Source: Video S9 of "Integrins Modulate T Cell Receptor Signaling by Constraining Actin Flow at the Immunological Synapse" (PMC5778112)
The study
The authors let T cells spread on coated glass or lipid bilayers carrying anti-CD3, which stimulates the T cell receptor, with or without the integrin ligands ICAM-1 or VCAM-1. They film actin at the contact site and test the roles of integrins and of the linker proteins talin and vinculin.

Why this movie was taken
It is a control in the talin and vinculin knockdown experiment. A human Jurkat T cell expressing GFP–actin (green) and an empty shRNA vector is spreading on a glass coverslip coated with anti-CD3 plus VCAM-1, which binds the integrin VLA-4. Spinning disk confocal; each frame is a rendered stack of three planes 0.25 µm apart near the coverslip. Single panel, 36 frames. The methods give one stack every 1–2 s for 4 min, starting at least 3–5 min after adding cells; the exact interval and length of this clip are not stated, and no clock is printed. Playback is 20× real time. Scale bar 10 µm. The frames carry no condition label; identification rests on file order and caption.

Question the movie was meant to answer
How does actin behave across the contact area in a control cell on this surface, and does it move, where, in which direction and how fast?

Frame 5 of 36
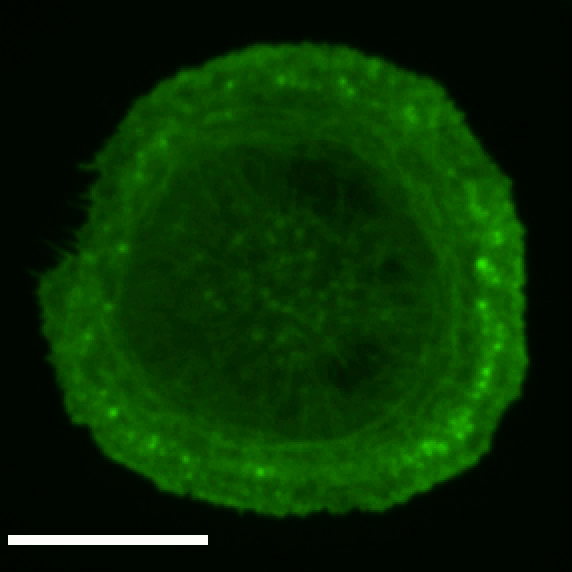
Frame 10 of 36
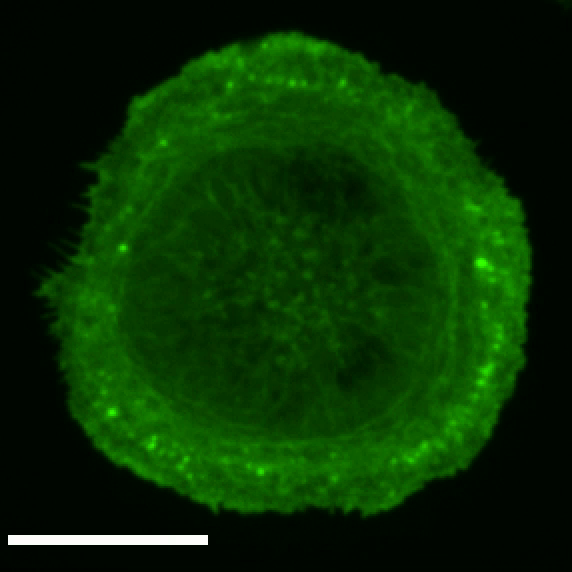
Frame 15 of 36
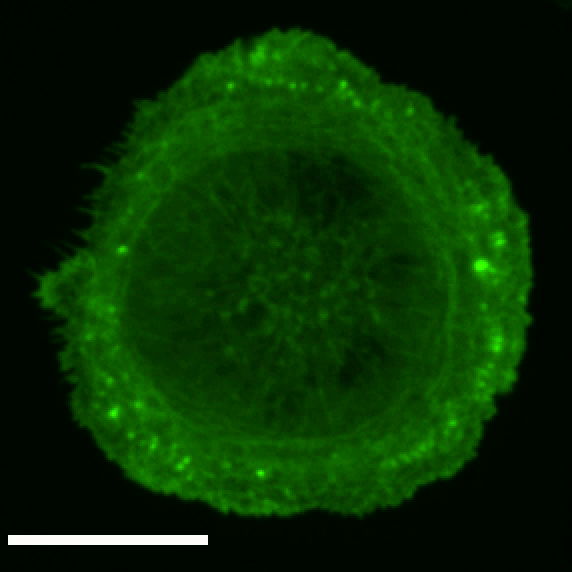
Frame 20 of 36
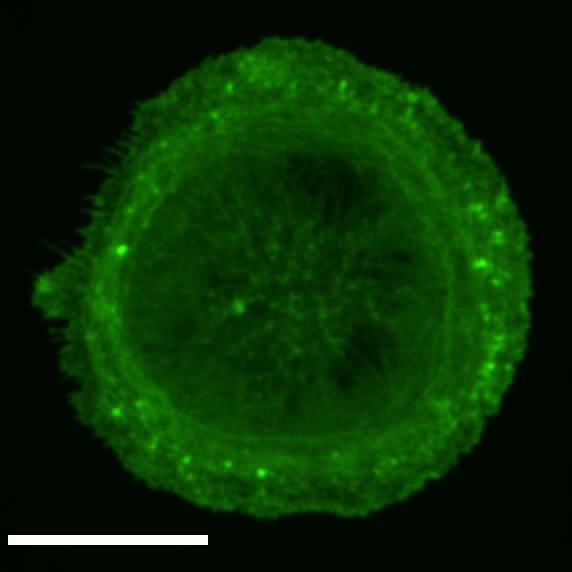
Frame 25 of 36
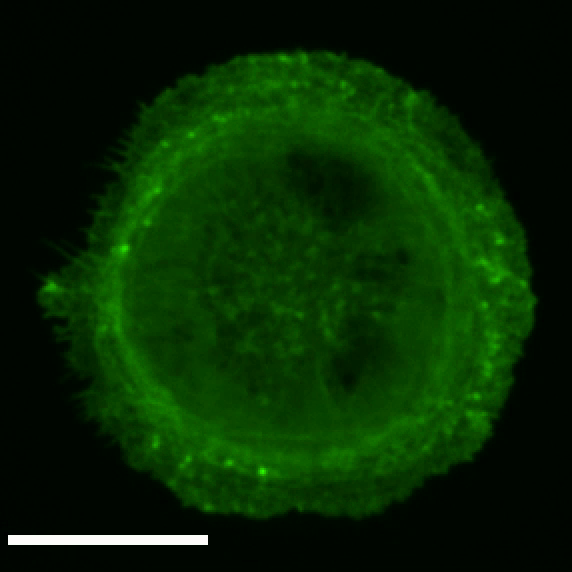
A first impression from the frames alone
One fixed actin site switches from round focus to edge-directed streak and back to a compact spot. Seen: a bright GFP-actin focus appears sharply at frame 3 and stays round and bright to about frame 19. It shrinks and flattens by 22-24. By 25-28 a streak runs from the same site out to the margin, where the edge forms a small point. The streak then shortens to a compact spot by 29-36, at nearly the same place on the glass. The notes treat the focus and the strand as successive structures; the coincidence of position suggests one long-lived substrate site that changes its actin architecture. Known: adhesion sites in other cells can template linear actin bundles. Inference: an adhesion or receptor cluster may switch from branched to linear (formin or VASP type) assembly, or act as the base of a microspike. A new filopodium folding inward over an unrelated focus is an alternative.

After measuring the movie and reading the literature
A fixed actin spot crossed by a strand
In one spreading T cell a bright actin spot stays put for the whole clip, and the streak that seems to grow from it is better read as neighbouring spots and a strand at the cell edge lining up with it for a few frames, although the spot's own brief thinning at that moment is not explained.

No marker or inhibitor was imaged, so nothing here can show what the structures are or why they change. What follows concerns one site in one cell.

A Jurkat T cell pressed onto glass coated with anti-CD3 and VCAM-1 carries a ring of bright actin spots near its edge. The first reader proposed that one of them changes from a round spot to a streak reaching the edge and back, as a single site switching its type of actin assembly.

The spot is real and remarkably still: tracked in 36 of 36 frames with a net shift of 0.25 µm. It was not born at frame 3 but is already there, weaker and diagonal, in frames 1-2. It is nearly round at frame 12, thin by frame 23 and compact again by frame 34, though part of the bright phase is clipped, which may exaggerate its roundness. Its contrast halves between frames 20 and 24 and recovers by frame 31.

The streak does not extend outward from the spot. A separate segment about 1.3 µm away strengthens from frame 19, a second fixed spot brightens at frames 19-20, and a strand at the edge appears at frame 25, before the gap next to it fills. The strand then swings sideways while the spot stays still. The streak is best read as a composite lined up for about five frames. This meets the reader's own refutation criterion.

Fixed spots are ordinary here: 35 of 40 long tracks in this cell are stationary. As strong a line to the edge appears at some time at 11% of 70 random points, and three other foci score higher. At the top of the cell a second event looks, by eye, as if marks at the margin run inward to an existing bead.

One result goes against pure coincidence. The spot dims and lengthens together as the line forms, and of 16 foci tested it is the only one to do both within four frames. Nine dimmed and nine lengthened separately, so one overlap is about what chance would give; but an interaction between spot and strand remains possible. The dimming starts before the edge strand appears.

The sequence was seen in none of five other movies, sampled at eight frames each. The source paper reports slowed actin flow on VCAM-1 and radial adhesion-like structures in fixed cells, not the history of one focus. The nearest opened paper describes filopodia starting at adhesion sites at the margin of COS7 cells.

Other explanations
(1) Physical interaction: the fixed focus and the strand share actin or tension (about 22%). For: A's dimming and elongation coincide at frames 23-24 and reverse, found together in 1 of 16 foci; a second strand ends on a bead. Against: dimming begins at frames 21-22, before the edge segment appears at 25; joint change in 1 of 16 is about what independent changes would give; only two events, one by eye.
(2) First reader's view: one adhesion site switches from branched to linear assembly and templates the streak (about 8%). For: fixed position, reversible shape change in A itself. Against: the line does not start at A and its outer end swings independently, which meets the reader's own refutation criterion; no nucleator label.
(3) Focus or display artefact (about 5%). For: brightness and focus jumps at frames 3-9; clipping at A in some frames from 4 to 20. Against: no clipping after frame 20, frame differences are only 2-4 grey levels over frames 20-36, and most other foci do not dim and elongate with A. F7 and F14 do elongate at frames 23-26 and F12 loses most contrast by then (1.21 to 0.29), so shared timing is not wholly absent.

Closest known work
PMC5651867 (He 2017, opened), nearest: in COS7 cells actin, Arp2/3, vinculin and integrin-β1 gather at the leading edge and filopodia then start from these sites. Same: a focus at the base of a linear bundle. Differs: there the site is at the margin and the bundle grows outward from it; here the focus is 2-2.6 µm inside and the line does not grow from it.
PMC5778112 (source, opened): same cells and surface; slowed flow, and radial focal-adhesion-like structures in fixed primary cells; no single-focus history.
PMC4355629 (Kumari 2015, opened): WASP-dependent actin foci at the T cell synapse, not detected in Jurkat cells on anti-CD3 + ICAM-1 bilayers. Same: discrete synaptic actin foci. Differs: primary cells, mobile ligand, TCR microclusters.
PMC7682986 (abstract only): talin-activated vinculin bundles branched networks in vitro; possible mechanism for the switching idea.
PMC7296148 (abstract only): filopodial bundles drift and collide; relevant to the swinging strand.
Left as new: only the description of one immobile focus in one Jurkat cell on VCAM-1 that thins and recovers while a strand passes.

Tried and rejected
Frame-repeat and brightness check: no repeats. Radial and angular kymographs and contrast by segment to see whether the streak grows outward: it does not. Census of stationary foci in six movies. Line score at foci and random points: A is in the top 11% but not exceptional; F15 was mis-entered and gave no valid score. Joint dimming-and-elongation test at 16 foci with a saturation check: A alone shows both; my earlier statement that neighbours do not flatten had not been measured and is now replaced by this. Nine literature searches returned no report of focus-streak-focus switching in T cells. Not converted to seconds because the frame interval is not stated.

